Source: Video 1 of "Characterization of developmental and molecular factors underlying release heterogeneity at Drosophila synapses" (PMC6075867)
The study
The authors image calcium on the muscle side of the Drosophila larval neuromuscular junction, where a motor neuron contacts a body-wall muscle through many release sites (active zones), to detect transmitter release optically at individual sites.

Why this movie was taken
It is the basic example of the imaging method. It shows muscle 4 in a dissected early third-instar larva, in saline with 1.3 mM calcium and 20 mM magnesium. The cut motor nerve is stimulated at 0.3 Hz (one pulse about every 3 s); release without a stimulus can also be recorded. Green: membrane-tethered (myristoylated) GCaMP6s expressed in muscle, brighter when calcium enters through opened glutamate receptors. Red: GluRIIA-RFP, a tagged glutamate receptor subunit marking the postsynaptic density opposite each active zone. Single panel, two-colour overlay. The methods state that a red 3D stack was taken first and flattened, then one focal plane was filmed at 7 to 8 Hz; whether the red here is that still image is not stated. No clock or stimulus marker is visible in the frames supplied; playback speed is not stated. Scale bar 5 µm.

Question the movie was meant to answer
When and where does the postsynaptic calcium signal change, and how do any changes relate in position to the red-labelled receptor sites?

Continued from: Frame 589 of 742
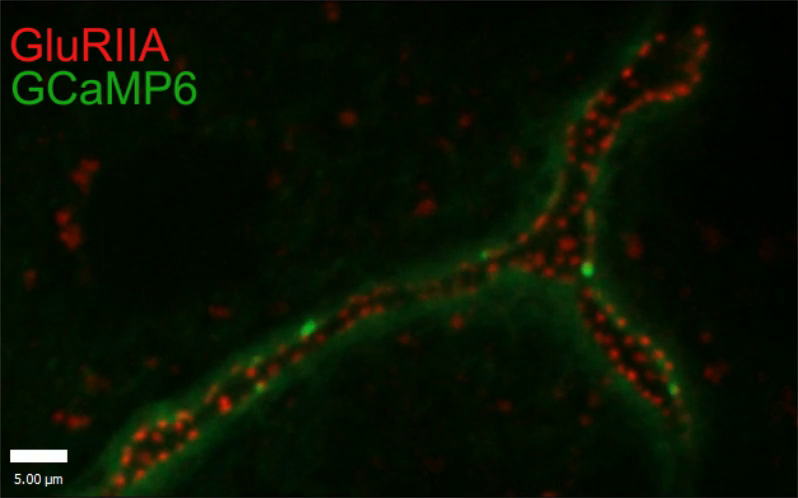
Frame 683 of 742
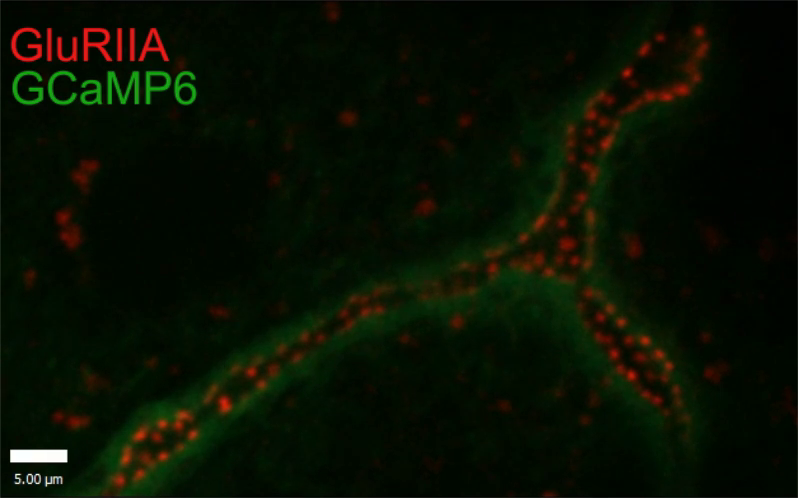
The muscle clears the fifth volley, then shows two more strong local calcium entries, each most likely from a single vesicle fusing spontaneously. All volley signals are near sleeve level by frame 605, including the late-starting site at the root of the lower branch, so the extra release there was brief.

At frame 615, GCaMP6s jumps in a spot about 1 µm wide on the outer edge of the long branch, within about 0.4 µm of a dim GluRIIA punctum, and is almost gone by 625. It comes about 32 frames after the volley, so it is unlikely to be directly evoked, though late release remains possible. The same position, to within about 0.3 µm, flashed in the second, third and fifth volleys. The same active zone, or a very near neighbour, therefore probably releases in both modes. A fainter spot appears further along the same branch at 613.

At frame 657, about 74 frames after the volley, a second spot about 1.2 µm wide appears inside the distal bouton, roughly 0.8 µm from the nearest of several puncta, and fades by about 673. The rest of the sleeve stays at baseline during it. At the earlier pacing, the next volley is due around frames 684–691, so the quiet at 683 is expected rest.

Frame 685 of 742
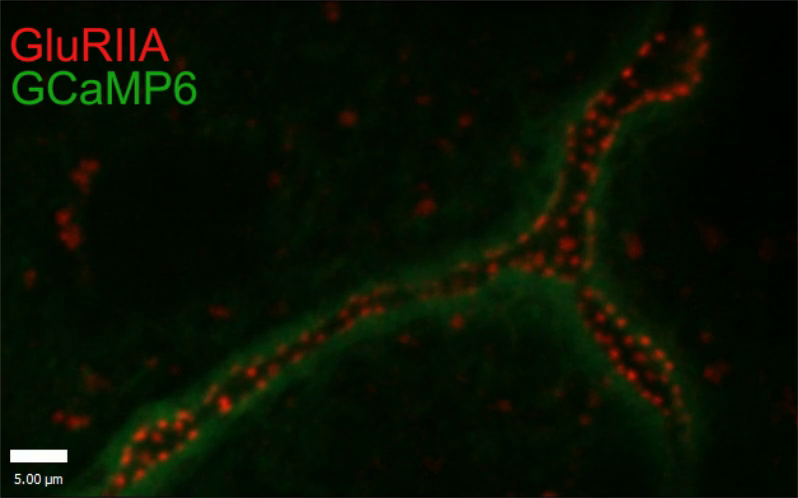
The muscle remains at rest, with no sign of transmitter release: from frame 683 to 685 no GCaMP6s flash appears at any GluRIIA punctum, and the sleeve keeps its dim baseline along all three branches. The lower branch, which responded at several sites in the fifth volley, shows only trivial flicker along its receptor puncta and muscle-side membrane, too little to count as calcium entry.

The sixth volley is only just due, since the window of frames 684–691 has barely opened. With each recorded frame probably shown about four times, these frames may hold just one or two real measurements. The silence therefore most likely means that the nerve has not yet fired, or that its response has not yet been captured, and it says nothing about release failing.

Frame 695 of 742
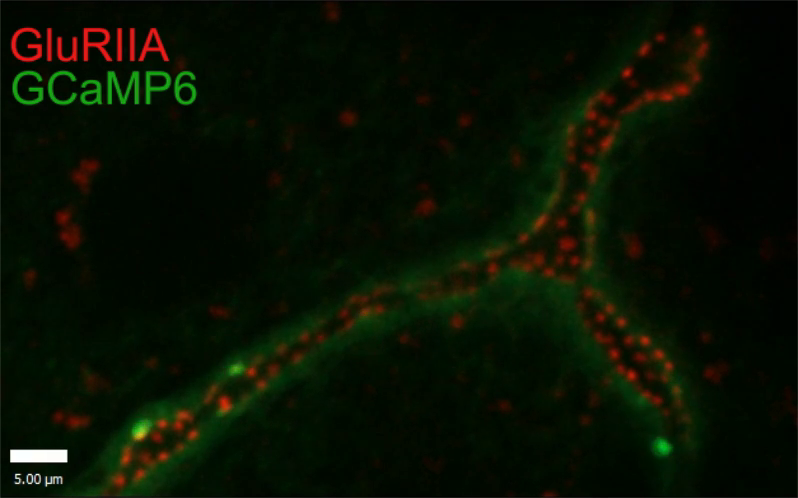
The motor terminal has most likely fired its sixth volley-producing action potential, on schedule, with release again at only a minority of active zones. GCaMP6s jumps at about a dozen sites on all three branches between frames 685 and 687, roughly 104 frames after the fifth volley. The distal bouton responds strongly again, so its weak response last time was probably chance variation rather than lasting depression.

The lower tip takes up a large calcium load about 3 µm from the nearest clear GluRIIA punctum, at the same position as the flash at 399. Its recurrence in a volley favours a real release site there, with receptors too dim or out of focus to see.

The weaker spots near the branch point fade by 692, while three strong ones shrink in place by 695, the distal one overlapping a receptor punctum. One site starts late. At the intense punctum on the long branch near the distal bouton, GCaMP6s is almost at baseline when the volley appears at 687, reaches a clear peak at 691 about half a micron from the punctum, and is halved by 695. Its lag of one recorded frame, about 0.1 s, suggests delayed release after the shock, although a chance spontaneous fusion cannot be excluded.

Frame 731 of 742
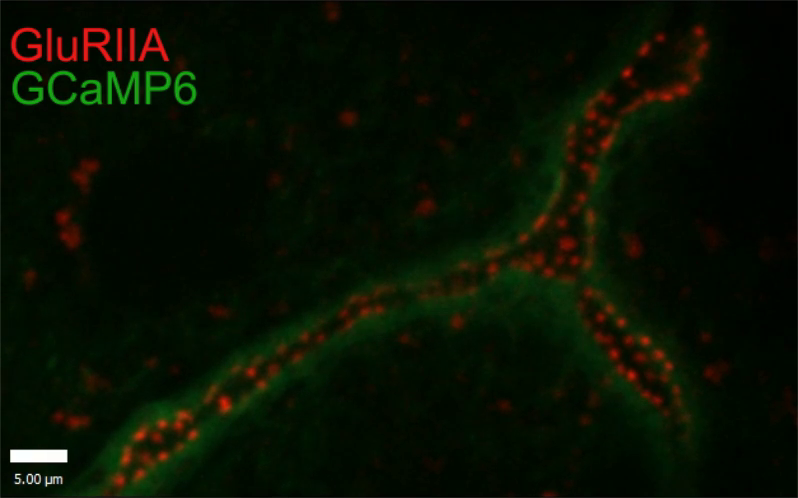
The muscle has cleared the sixth volley's calcium and rests between shocks. The three strong sites recover at different rates: by frame 701 the distal bouton is close to sleeve level, the long-branch spot is a faint trace and the lower-tip spot is dimmer but still distinct. All three are gone by 707, within about 20 frames of onset. At roughly four movie frames per recorded one, that is about 0.7 s, in line with earlier volleys.

In the distal bouton, a GluRIIA-RFP punctum remains where the flash had been, supporting release opposite that receptor patch. At the lower tip no punctum is revealed, so the flash was not simply masking a well-labelled site. Its source probably lies out of focus or carries little tagged receptor.

No strong flash follows, but GCaMP6s brightens faintly around frames 725–731 at a small spot on the upper branch near the branch point. This is probably a weak spontaneous fusion, because it comes about 38 frames after the volley with the rest of the sleeve quiet. At the usual pacing the next volley would come near frames 787–794, after the movie ends.

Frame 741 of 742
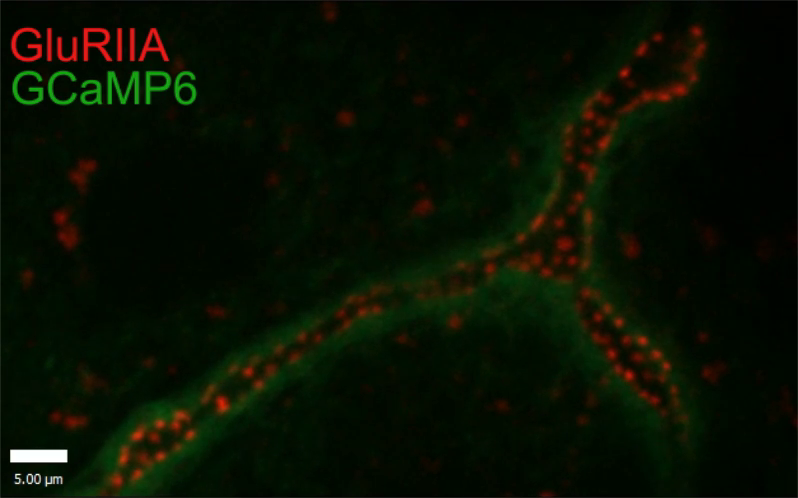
The muscle ends the movie at rest between shocks, with its calcium handling back at the level seen before the first volley. From frame 731 to 741 no new GCaMP6s flash appears at any GluRIIA punctum, the faint upper-branch spot fades, and the sleeve stays dim along all three branches. The sixth volley began only about 54 frames earlier and the usual spacing is 100–107, so the nerve has probably not been stimulated again, and the silence says nothing about release failure.

Between frames 731 and 733 the arbor and off-arbor spots jump together by about 0.2 µm, exactly reversing the step at 533. A single-step return of that kind is an image-alignment change, not muscle contraction or receptor movement.

Across the movie, six full volleys and the fading response at 399 each drew release from a changing minority of sites, with lone flashes between them. Their calcium signals mostly arose at or just muscle-side of receptor puncta. The clear exception is the lower tip, whose receptor patch remains unseen.

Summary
The motor axon's boutons hold many active zones, each facing a muscle patch of glutamate receptors marked by GluRIIA-RFP. When a vesicle fuses, glutamate opens those receptors, and the entering calcium brightens the tethered GCaMP6s nearby. Six times, at about frames 94, 194, 300, 476, 583 and 686, roughly 12–20 places on the three branches brighten together, most likely because the nerve was shocked. Most receptor sites stay silent each time, and the responding set changes, so release is probabilistic under this high-magnesium saline. Most signals appear within one recorded frame (about four movie frames) and fade in place, nearly all within about 25 movie frames. The spacing is 100–107 frames except between the third and fourth volleys. There, dim patches appear on all three branches at 399 with one clear lower-tip spot, just after the receptor image changes at 395. This is probably the tail of another volley at a join between recordings. The movie also opens on a faint fading response. Between volleys, clear lone flashes at 35, 57, 69, 139, 459, 511, 615 and 657 are probably spontaneous single-vesicle fusions; the one at 409 could be late release, and several fainter ones also occur. The muscle ends at its initial resting level, with no visible calcium build-up.

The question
The movie answers this well for timing and partly for position. Brief calcium signals appear in synchronous volleys (frames 95, 195, 301, 477, 583, 687) and as lone flashes (for example 35, 139, 511, 615, 657), all confined to the synaptic sleeve. Most lie at or within about a micron of GluRIIA puncta, often on the muscle side (frames 459, 589, 615, 695), consistent with entry through receptors opposite active zones. Matching each flash to one site is less certain: crowded puncta, the long streak at 301 and the off-punctum lower tip are ambiguous. GluRIIA behaves as a still reference: it stays fixed except for a change at 395 and alignment steps at 533 and 733, so it cannot report receptor changes. Without a stimulus marker, evoked and spontaneous release are separated only by inference from synchrony. That inference is helped because, in the strong lone flashes examined, the rest of the sleeve stays flat.

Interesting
1. The lower-tip spots at 399 and 687 coincide with each other, yet lie about 3 µm from any clear GluRIIA punctum and 2 µm from a very faint one. They may mark an out-of-focus synapse or one poor in GluRIIA. I am fairly sure of the mismatch, not of its cause. Volumetric imaging with staining for GluRIIB and the active-zone protein Bruchpilot would test it.

2. Some places release in both modes. The long-branch spot that flashes alone at 615 lies within 0.3 µm of responses in the second, third and fifth volleys, and the lone flash at 511 lies within 0.4 µm of a fourth-volley site. The distal bouton and lower-tip region answer all six volleys, though the bouton only weakly in the fifth, whereas the upper branch varies. Other work links evoked release probability to calcium-channel and GluRIIA abundance [PMC9846329]; here, regions may simply hold more sites. Confidence is moderate, from six volleys. Hundreds of shocks mapped per site would separate these.

3. Two sites start about one recorded frame (0.1 s) after their volley: one at the root of the lower branch (585–589) and one at the intense punctum on the long branch (691). This could be delayed release or chance spontaneous fusion. Confidence is low to moderate, from two events. Faster imaging with a stimulus marker, and a slow presynaptic calcium buffer (EGTA-AM), would test it.

